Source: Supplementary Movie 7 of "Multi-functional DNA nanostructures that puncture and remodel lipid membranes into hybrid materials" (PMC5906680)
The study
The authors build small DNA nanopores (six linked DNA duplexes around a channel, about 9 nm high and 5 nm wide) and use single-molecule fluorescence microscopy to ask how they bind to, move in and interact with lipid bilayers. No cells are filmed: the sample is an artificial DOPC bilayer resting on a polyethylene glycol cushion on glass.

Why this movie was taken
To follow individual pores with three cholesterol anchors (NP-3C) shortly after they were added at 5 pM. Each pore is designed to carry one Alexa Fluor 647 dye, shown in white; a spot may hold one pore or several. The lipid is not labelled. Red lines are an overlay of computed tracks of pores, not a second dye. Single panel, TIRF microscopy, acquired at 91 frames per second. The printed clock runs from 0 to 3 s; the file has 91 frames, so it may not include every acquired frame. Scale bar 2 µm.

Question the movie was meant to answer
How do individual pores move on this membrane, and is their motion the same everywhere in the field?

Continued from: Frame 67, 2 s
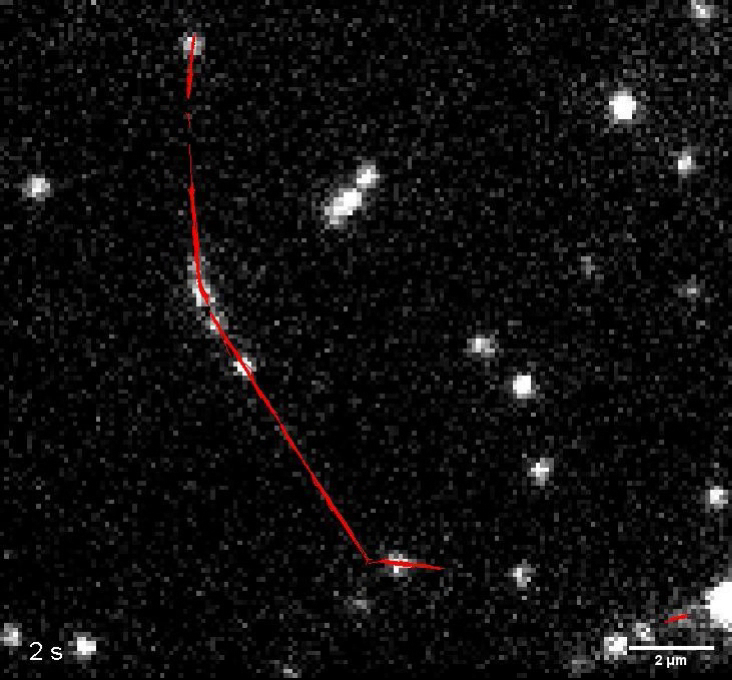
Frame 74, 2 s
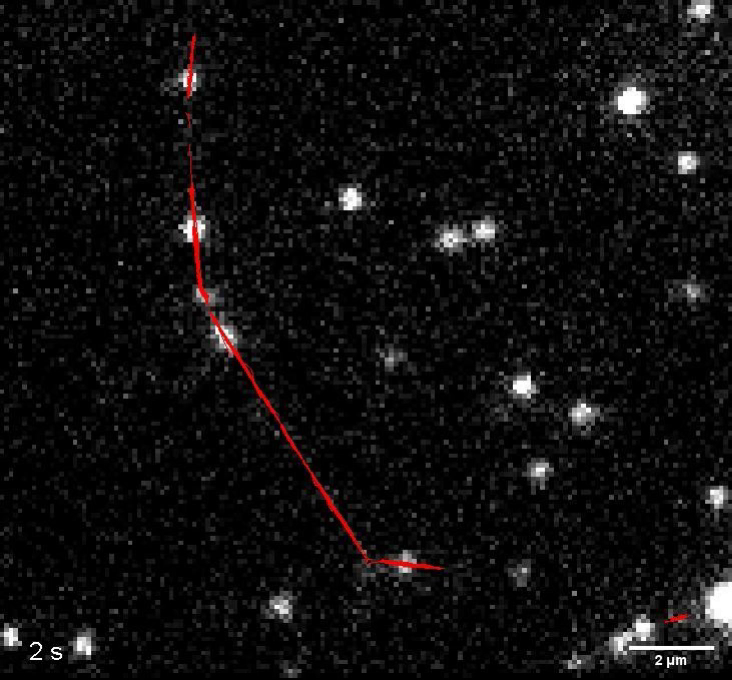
Diffusion now takes apart the gathering in the open bilayer, confirming an encounter rather than binding. The three overlapping pores resolve about 0.5-1 µm apart. The central spot holds within a few tenths of a micrometre, while two pores, if identities held, end about 2.4 and 3.2 µm away; another mobile pore passed nearby, so they may not be the same two.

In the lane, the crowd also loosens. One pore climbs to about 1.5 µm above the stuck pore, and the slant pore moves back to about 1 µm below it. The stuck pore keeps its place but looks dimmer, and no crossing is seen. The top pore slips out of the field, then one re-enters and descends about 1.6 µm along the line.

An outside pore comes within about 0.4 µm of the corner. Afterwards a spot lies beyond 2 µm away and the lane spot there briefly brightens, so I cannot tell a turn away from an entry. A capture into the lane is still unproven.

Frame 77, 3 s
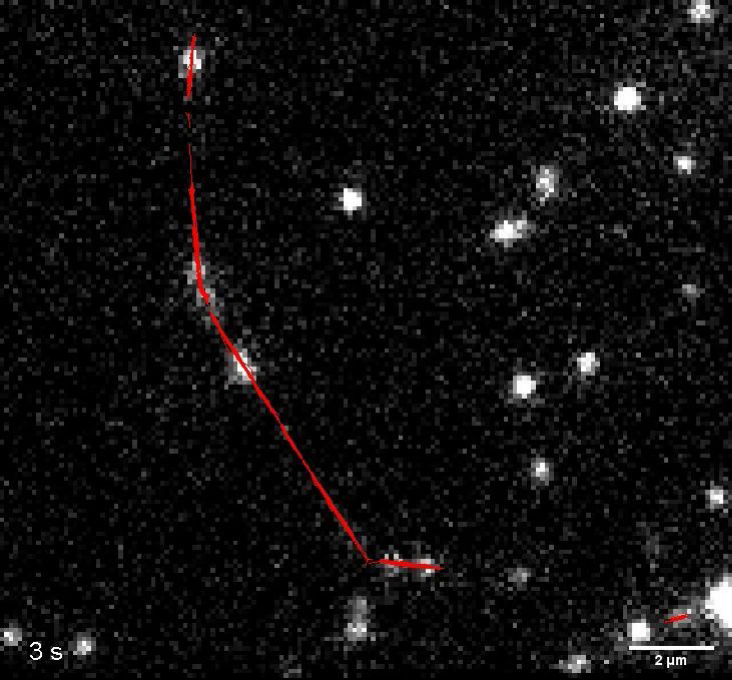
Thermal diffusion keeps mixing pores in the open bilayer while lane pores move only lengthwise. Two mobile pores about 0.8 µm apart first widen to roughly 1 µm, then overlap about 1.5 µm farther right. A spot then lies about 1.5 µm away beside a still elongated spot, so a third pore had probably joined unseen. Another pore takes steps of about 0.8, 2 and 1.1 µm, turning each time, while two fixed spots it passes and the central spot barely move.

In the lane, one pore descends about 1 µm until it blurs into the stuck pore, and the slant pore retreats about 0.9 µm, with no crossing visible. The top pore moves about 0.6 µm outward, then slightly back, opposing any shared flow. The pair past the corner resolves again.

Outside the corner, a wandering pore comes back and ends beside the dim fixed spot that has marked a place about 1.2 µm outside the lane since the start; neither visibly enters. Short-row spots spread lengthwise again.

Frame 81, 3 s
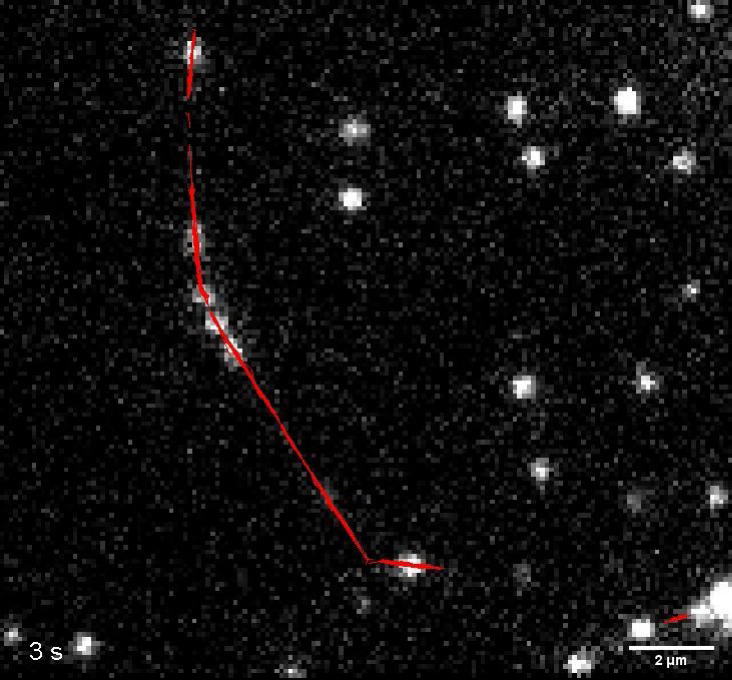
Free diffusion breaks up the open-bilayer gathering and confirms that it held three pores, because the elongated spot resolves into two beside a third. If identities held, one pore then steps about 0.8, 1.4 and 0.7 µm toward and past the central spot. It comes within roughly 1 µm without stopping, while that spot stays put. The other two merge into one brighter spot and then lie about 1.3 µm apart, so the encounter left no lasting bond. A fixed spot right of centre dims for a single frame and recovers in place, as blinking would; the central spot keeps its brightness.

In the lane, the slant spot moves toward the stuck pore and resolves into two up to about 1.7 µm apart. It was probably two pores overlapping since their earlier merger, though an unseen crossing could look the same. Another pore climbs to about 1.4 µm above the stuck pore. The top pore runs about 1.1 µm outward and 0.9 µm back, and the pair past the corner overlaps again, all lengthwise.

Outside the corner, the wandering pore is no longer seen while the dim fixed spot remains, with no visible capture.

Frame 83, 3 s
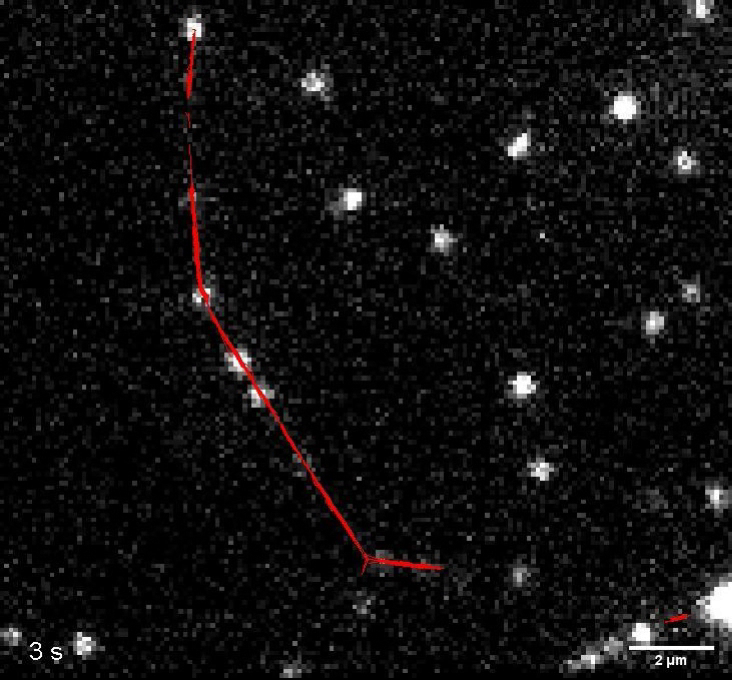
Diffusion redistributes pores in both settings. In the open bilayer, the two pores that had just separated move in turning steps of roughly 1-2 µm and end almost 3 µm apart. Their identities may have swapped, but no pair stays together. A pore near the immobile central spot pauses, then steps about 1.4 µm away and toward the lane, ending nearly 3 µm short of it. Several fixed spots hold their positions.

In the lane, the two slant pores spread from 0.8 to 2 µm, then close to about 0.9 µm, moving away from the stuck pore overall. Above it, one pore climbs about 1.1 µm, then stays near there, leaving the stuck pore alone in place: whatever holds it does not depend on neighbours.

Past the corner, the bright overlapping pair abruptly becomes faint, through dark dyes, bleaching, detachment or fast motion blur. A short new track spur leaves the line there, too small to show an exit. The compact short-row spot again spreads lengthwise into several, supporting a second lane.

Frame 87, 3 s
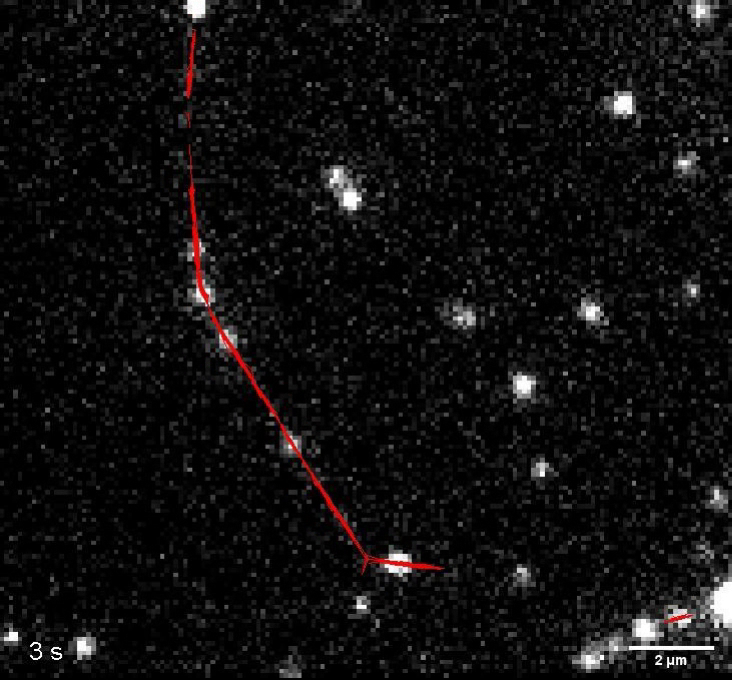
Fast two-dimensional diffusion in the open bilayer again contrasts with one-dimensional motion in the lane. The pore that had left the immobile central spot returns, if identity held, in turning steps of about 0.8-2 µm, ending 0.6 µm from it but still resolved. A second pore steps 2 µm, then about 0.7-0.9 µm at a time, blurred in some exposures. A third, on the upper right, apparently leaves past the field's edge.

In the lane, the two slant pores first draw together, then spread to about 3 µm apart, so their proximity was again not binding. The pore above the stuck one descends about 1.2 µm and then hovers about 1 µm away, with no crossing visible.

Past the corner, the faint pair abruptly brightens again at nearly the same place. That favours dark dyes or motion blur over bleaching or detachment, although replacement pores remain possible. The dim spot about 1.2 µm outside the corner is where it was at the start, so it is pinned, and another pore passes below it without stopping. Short-row spots again regroup lengthwise.

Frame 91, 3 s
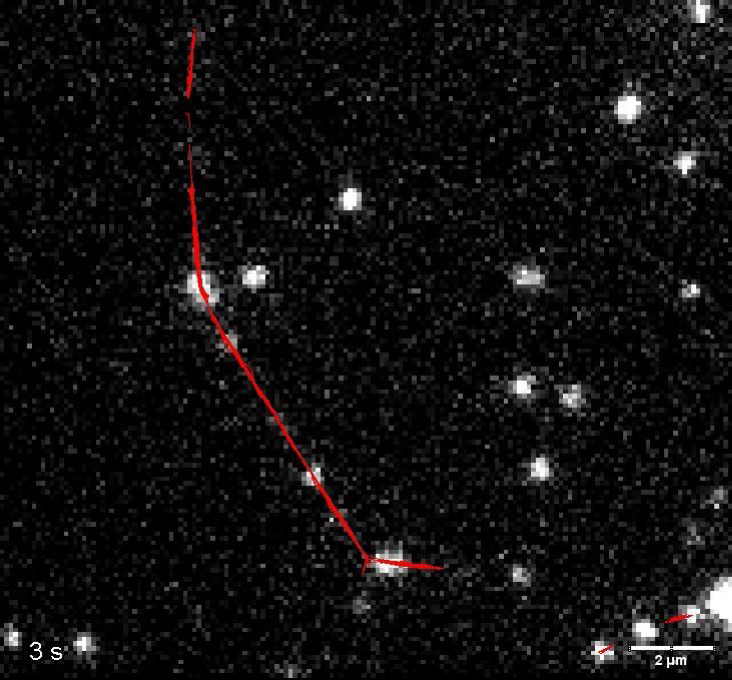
The pores past the corner now give the clearest evidence that the bend is passable. The pair resolves, one member moves around the turn onto the lower slant until they lie about 1.3 µm apart, and then they overlap again on the original side. The slant pore moves about 1.1 µm up, then 1.5 µm down, while a pore from above blurs into the stuck one, without a visible crossing.

In the open bilayer, a pore leaves the unmoved central spot in steps of about 1.1–1.3 µm and ends roughly 1.3 µm from the lane, still outside. Another probably meets a fixed spot, which brightens, elongates, then resolves into two 1.2 µm apart: a passing encounter, not binding.

A second track in the short row also lies along it, strengthening the second-lane reading. Over 3 s, motion therefore differs by place: free, lane-restricted or pinned, probably reflecting local membrane structure. What forms the lanes, and how pores enter them, remains unseen.

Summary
Three cholesterols tether each DNA pore to the DOPC bilayer, and thermal motion then carries it through the fluid lipid without an energy source. At clock 0 s, bound pores were already sparse enough to resolve. Several lined up along a curved path on the left, and a shorter row lay near the aggregate. From 0 to 3 s, the curved-row pores moved back and forth lengthwise, often in opposite directions, with sideways departures below about 0.1 µm. They overlapped and separated repeatedly. One pore near a bend stayed put throughout, and the short row also held a fixed spot. At about 1 s one pore probably rounded the lower corner, and at about 3 s another went round it and returned. In the open bilayer, other pores took turning steps of roughly 0.3–2.3 µm per frame, and several spots remained fixed. The bright central spot alternated: it moved at first, stopped for about 0.7 s, moved again, then held within about 0.1 µm for more than the last second. Encounters left no visible lasting pairs, although bleaching, blinking and swapped identities limit how long any one pore can be followed.

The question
Individual pores move by what looks like thermal diffusion, and their motion is not the same everywhere. It is nearly one-dimensional in the curved row, apparently so in the short row, two-dimensional in the open bilayer, and absent or intermittent at fixed spots. The movie answers this clearly in kind, but only partly in detail. The early 0 s frames already show lengthwise steps; the 2 s frames show lane and open-bilayer motion together; the 3 s tracks retrace the same narrow line. All drawn tracks lie on or beside the two rows, so free motion was followed without them. The few pores traceable frame to frame moved about 0.2–0.6 µm (root mean square) along the lane, against about 0.9 µm per axis for one free pore, a hint of slower lane motion from very few pores. The clock advances 1 s per 25 frames although acquisition was at 91 frames per second, so diffusion coefficients are not safe to give. The lipid is unlabelled here, so this movie alone does not identify the lanes; the study's own captions call them lipid nanotubes, which fits such narrow, bent, continuous paths. It cannot distinguish surface-bound from membrane-spanning pores.

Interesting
First, no pore was clearly seen entering or leaving the curved lane, although free ones came within about 0.4–1 µm; one, early on, was lost from view about 0.4 µm beside it and may have entered. In a companion movie, a pore likewise wanders beside a nanotube for several seconds without visibly travelling along it. A narrow, highly curved neck between flat bilayer and tube could make exchange rare. Mobile spots on both sides make a simple outer edge less likely. Confidence is moderate for retention and low for cause. Longer two-colour tracking, with the lipid dyed, would test this.

Second, the immobile lane pore sits at a bend, and no neighbour visibly passed it. Roughly two mobile pores stayed resolvable above it and three, later two after one rounded the corner, below it, so no net crossing is needed to explain the counts. Immobility is well supported; blockage is not, because overlap hides crossings. In the companion two-colour kymograph of another nanotube, a trace changes sides of a fixed one, so a stuck pore need not be a barrier. Two-colour pores here would settle it, and replacement pores stopping there would implicate the site.

Third, the central spot stops and restarts without a lasting change in brightness. It may make reversible contacts with the glass or a membrane defect, or switch insertion state; simulations of a six-duplex pore with a hydrophobic band find a force barrier against leaving the bilayer once it spans it (PMC5364398). Stop-and-go motion is fairly certain, its cause unknown. Varying cushion thickness and cholesterol number, with simultaneous conductance recording, could separate these.

